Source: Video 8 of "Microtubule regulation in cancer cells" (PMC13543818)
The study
The author uses live imaging and computer tracking of growing microtubule ends to compare microtubule behaviour in cancer cells, in cells carrying an oncogene or a viral protein, and in drug-treated or patient-derived cells.

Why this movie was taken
It belongs to the part on the MYC oncogene. The cells are hTERT-immortalized retinal pigment epithelial cells engineered to overexpress MYC constitutively (RPE-MYC); the comparison cells have very low MYC. The single grey channel should be fluorescently tagged EB1, which binds transiently to growing microtubule plus ends and makes comet-like spots; the exact construct is not stated for these cells. One panel, 120 frames, no printed clock or scale bar. The paper gives one image every 0.5 s for 1 min (120 images) for its organoid movies; whether that applies here is not stated. No drug is mentioned.

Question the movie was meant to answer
How do the mitotic spindle and its EB1 comets look and behave over time in a dividing cell that overexpresses MYC?

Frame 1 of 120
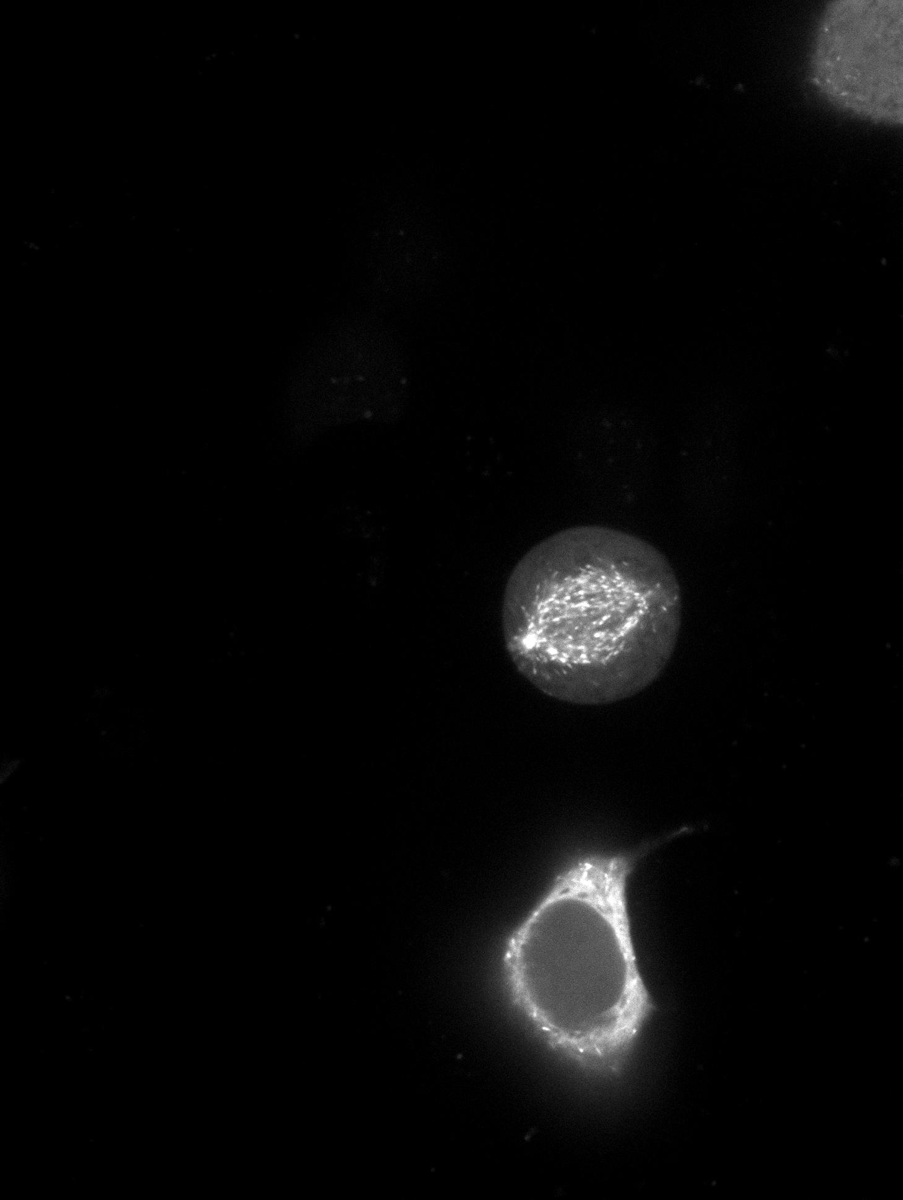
The round cell is in mitosis and has already built a bipolar spindle from microtubules that turn over continuously. Each microtubule adds tubulin at its plus end, and EB1 binds the freshly added stretch for only seconds, so each comet marks an end growing at that moment and shrinking or paused ends stay dark. In mitotic cells generally, centrosomes and microtubules already in the spindle nucleate new ones; some plus ends reach kinetochores or overlap with the opposite half, while astral ones probe the cortex and position the spindle.

Here short EB1 streaks fill a spindle-shaped body that spans most of the cell. They converge on an intense focus close to the cortex, probably a centrosome nucleating many microtubules. The opposite pole is fainter, perhaps because the spindle is tilted out of focus. Few comets run into the surrounding cytoplasm, so visible astral growth is sparse. Chromosomes are unlabelled; the shape suits late prometaphase or metaphase, but alignment cannot be judged.

The elongated neighbour is in interphase, its dimmer nucleus intact inside EB1-rich cytoplasm where high soluble signal blurs individual comets. The movie can test how growth and spindle shape behave under high MYC, though attributing anything to MYC needs the low-MYC cells.

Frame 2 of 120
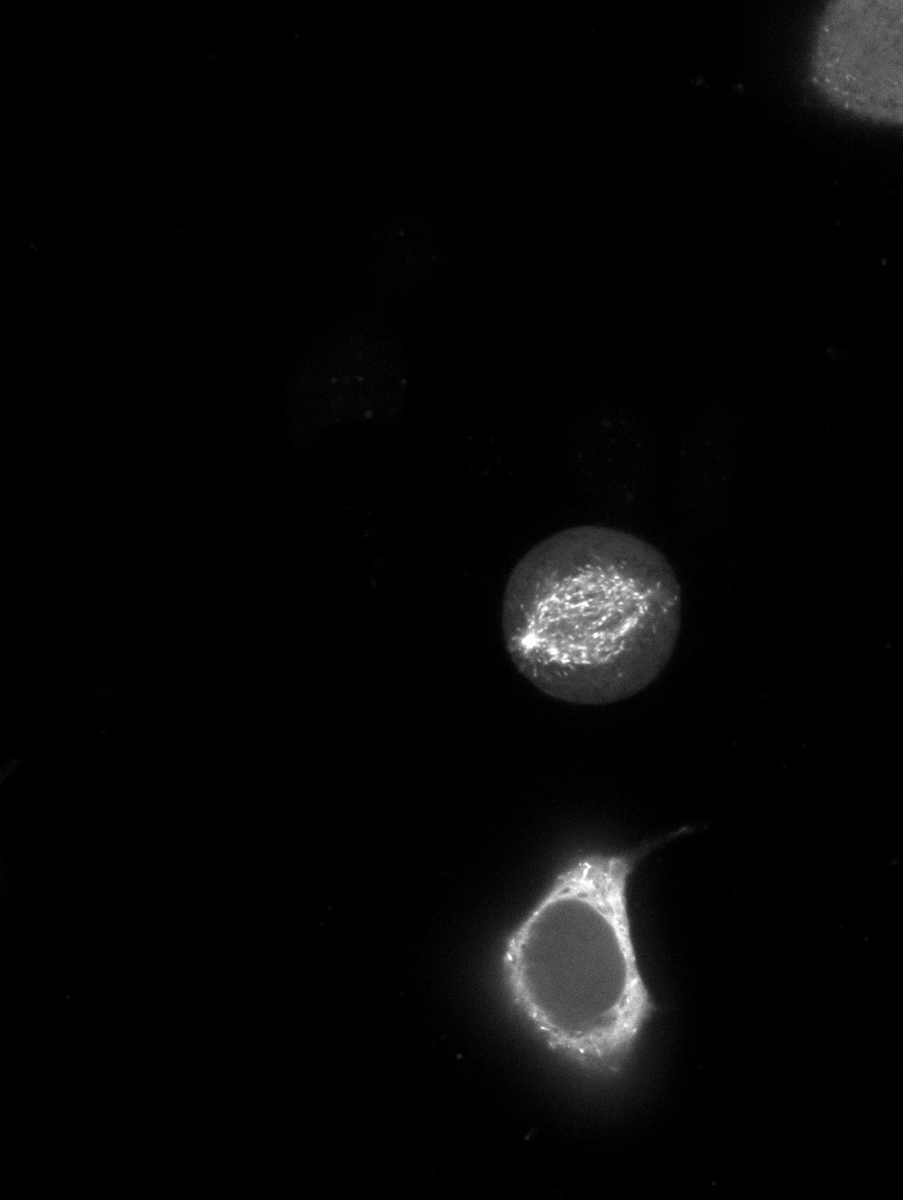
The spindle holds its form while the growing plus ends inside it change. Between these two frames the bright pole stays beside the cortex and the spindle's outline and tilt are the same, but the fine pattern of EB1 comets within it has shifted. That fits ends advancing by a small step while EB1 binds fresh tubulin at the tip and leaves the older lattice behind. Some comets may also have moved in or out of focus, so one frame pair cannot give a growth speed or separate new growth from catastrophe.

The pole focus persists, as expected if many young microtubules keep starting there. Short comets still fan out beside it toward the nearby cortex, so astral growth is present at this pole, though sparse elsewhere. The interphase neighbour keeps its shape, with only small changes among its peripheral comets. No mitotic transition is visible, and the short interval would not be expected to show one.

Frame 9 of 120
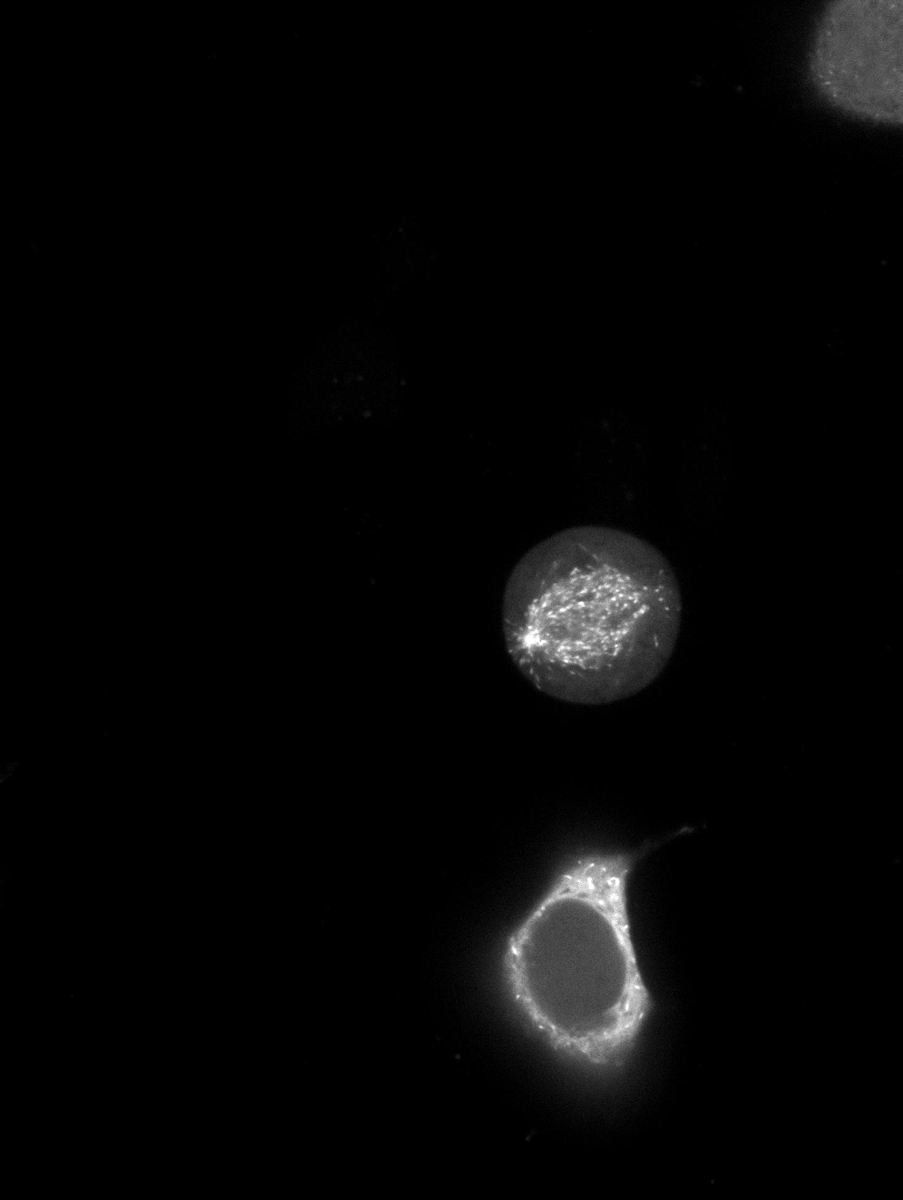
The mitotic cell is sending growing microtubules beyond the spindle as well as renewing those inside it. Over this interval the bright pole becomes a clearer star, with EB1 comets radiating toward the nearby cortex and one now lying close to the cell edge below it. Isolated comets also appear in the cytoplasm flanking the spindle and near the cortex by the fainter pole, so my earlier description of astral growth as sparse elsewhere was partly a matter of which ends were growing in focus at that moment. A slight focus shift could add to the effect, since comets in the interphase neighbour also look somewhat crisper.

In other cells, astral ends that reach the cortex can be captured by dynein, which pulls on the spindle. Here the poles and spindle axis barely move, so any such forces are probably near balance. Inside the spindle the comets rearrange while its overall form persists, with no sign of anaphase elongation.

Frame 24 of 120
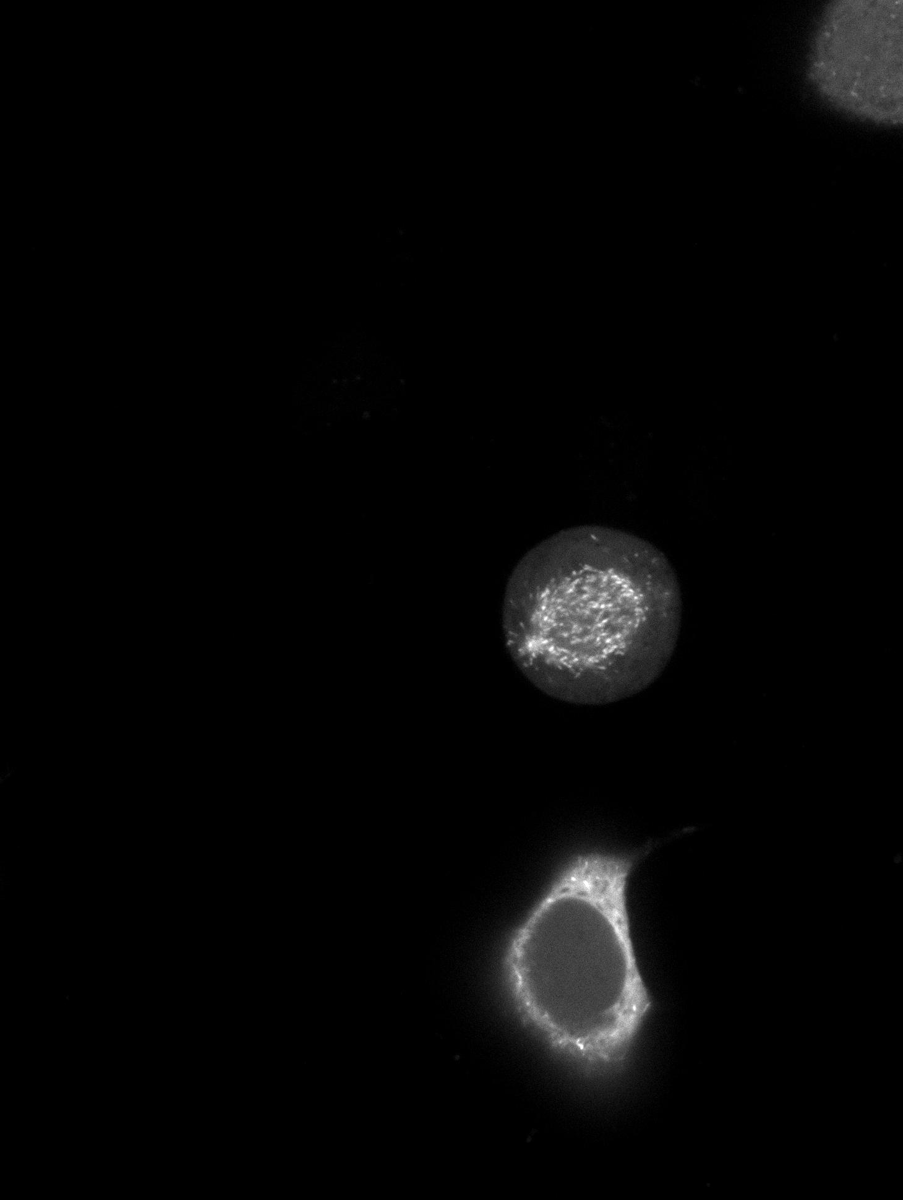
The spindle keeps renewing its microtubules, but it has turned and the section through it has changed. Midway through this interval its axis swings by about 4 degrees, moving the near pole a little along the cortex toward the side facing the interphase neighbour. Over the same frames the bright pole loosens into a cluster of EB1 comets, the far end loses its taper, and the comet-filled body looks shorter and rounder.

The apparent length falls by only a few per cent and the halves stay together, so a real shortening is not needed. A spindle that rolls in the plane probably also tips out of it, so the section would cut it away from its pole-to-pole axis. Focus drift could add to this, but the interphase neighbour's comets and nuclear boundary are about as sharp as before. Meanwhile ends fan out from a point just past the far end, so a second pole is nucleating there although it never shows as a bright focus. The dimmer near pole is not good evidence for reduced nucleation.

There is no anaphase elongation.

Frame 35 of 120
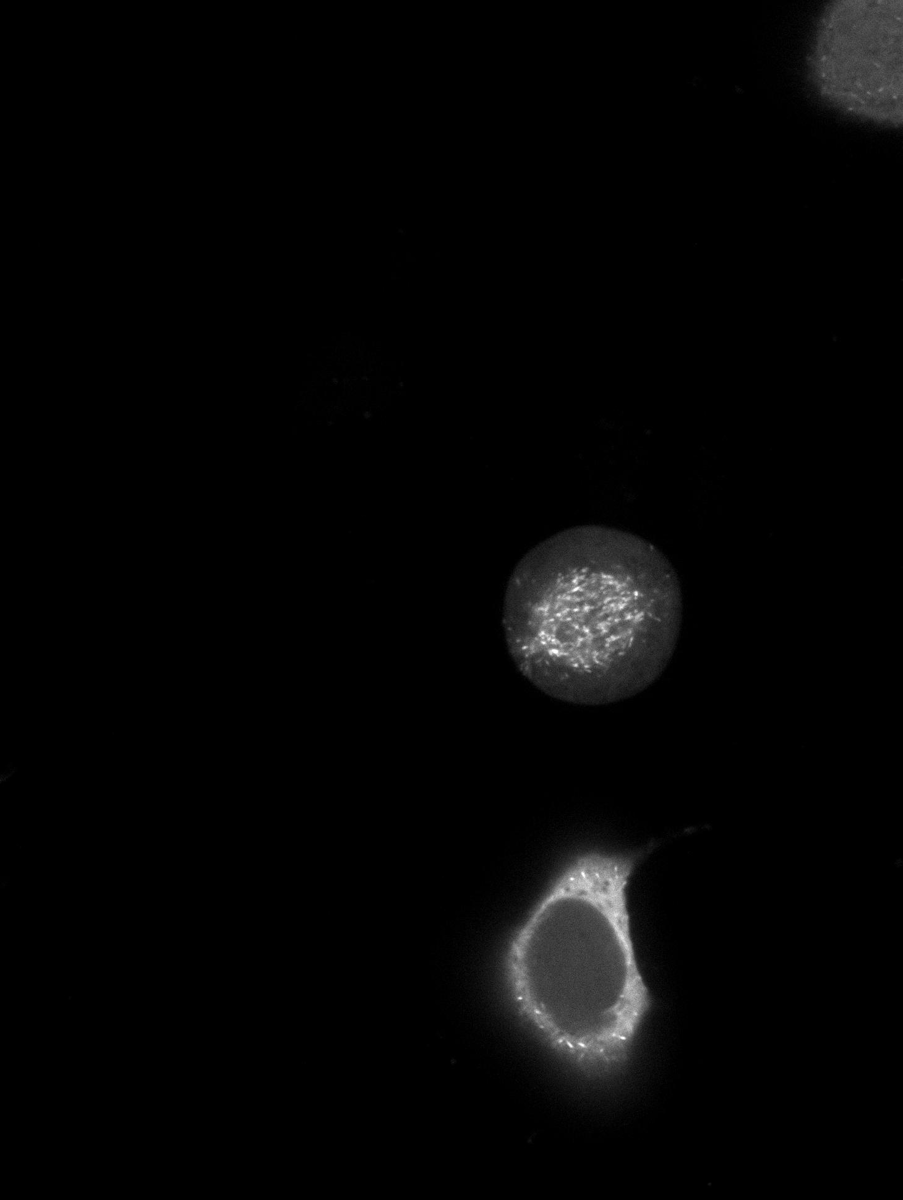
The spindle goes on renewing its microtubules, while the section through it moves further from the near pole. The last compact EB1 core there breaks up into separate comets over the first half of this interval. A small bright cluster briefly re-forms and loosens again, but the comets stay close to the same stretch of cortex, so the pole has probably left focus rather than stopped nucleating. The spindle also looks a little shorter at unchanged width, as expected if its axis tips out of the imaged plane. The interphase neighbour's comets sharpen into distinct streaks along the margin, which fits some focus drift, but its nuclear boundary is no sharper, so new growth there could explain it. Tilting and drift both remain possible.

Within the spindle many comets now show as short dashes running roughly along the pole-to-pole axis, as expected of ends growing through aligned bundles. The dark gaps between them could be chromosomes or bundles with few growing ends. A few comets still lie near the cortex. The spindle neither elongates nor splits, so there is no sign of anaphase.

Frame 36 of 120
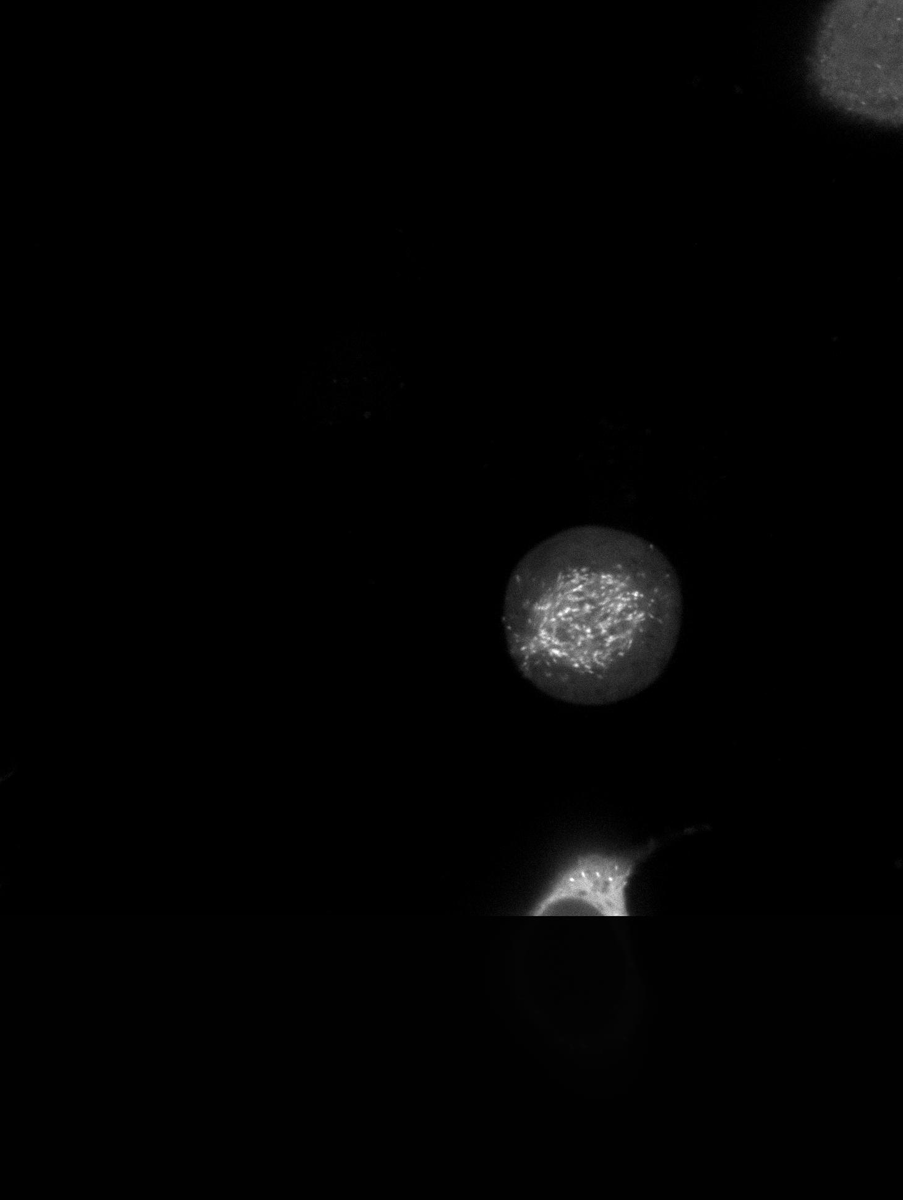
The mitotic spindle carries on through this single-frame step with no change of state. Its EB1 comets rearrange slightly within the same outline, a few remain near the cortex around the near pole, and the two halves neither separate nor elongate. This is what microtubule ends adding a little tubulin at steady state should look like over so short a time.

The interphase neighbour has not lost its EB1 or its microtubules. Its signal stops at a straight line that cuts through nucleus and cytoplasm alike, and a faint ghost of the cell remains below, so this is an incomplete image rather than a cell response. Above the line, the nuclear boundary and cytoplasmic EB1 level are unchanged, and comets sit almost where they were. No catastrophe or EB1 release should be inferred from the missing part, and comets there cannot be followed through this frame.

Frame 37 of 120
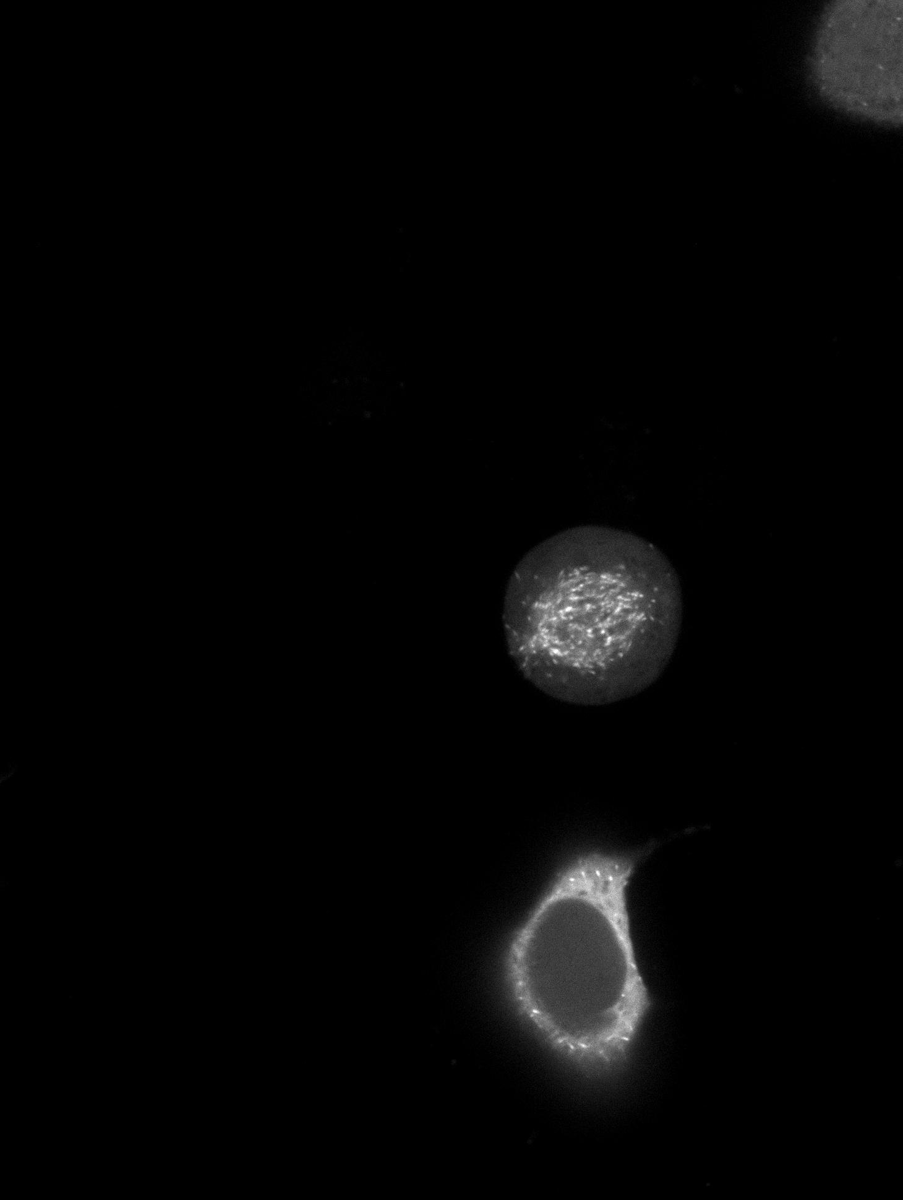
The interphase neighbour still has its whole microtubule array, which confirms that its missing part one frame ago was an incomplete image. The full cell is back with the same outline, and the comets near its thin process have hardly moved. An EB1 pool and array could not be lost and rebuilt in one step.

Its growing ends now show as short streaks concentrated along the margin at both ends of the cell, where plus ends arrive in interphase cells generally. The nucleus stays dimmer than the cytoplasm, as expected if an intact envelope keeps most tagged EB1 out. The round cell shows no such compartment, and its diffuse EB1 surrounds the spindle, consistent with envelope breakdown. Its lower background may simply reflect lower expression.

The spindle's comets rearrange only slightly within the same outline, so steady growth continues without visible anaphase onset.

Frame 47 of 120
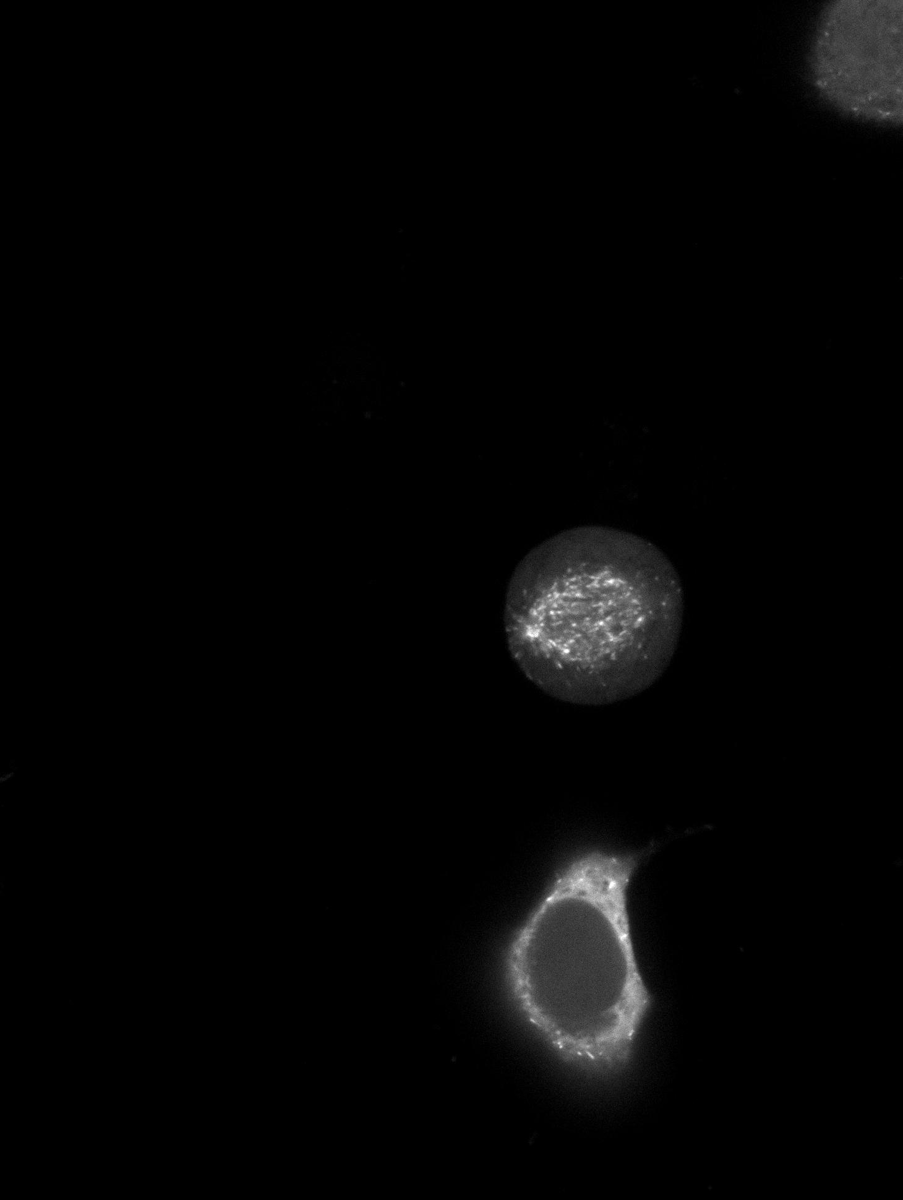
The spindle rolls, and its near pole comes back into view as it does so. Its axis turns by about 7 degrees while the cell outline and the interphase neighbour stay still, carrying the near pole along the cortex away from the neighbour. Comets at that pole stay loose at first, gather into a small star in the middle of the interval, then tighten into a bright EB1 core with short streaks radiating from it, and the spindle tapers toward it again. The pole had therefore probably tipped out of the imaged plane while its centrosome kept nucleating. A burst of nucleation could brighten the core, but would not explain the turn and returning taper. In human cells dynein at the cortex pulls on astral microtubules, and uneven pulling is a likely cause, though no force is seen here.

In the interphase neighbour a bright spot appears between nucleus and thin process and begins to creep toward the process. That suits converging growing ends better than a centrosome.

Astral comets again lie near the cortex on both sides, including beyond the far end. There is no anaphase elongation.

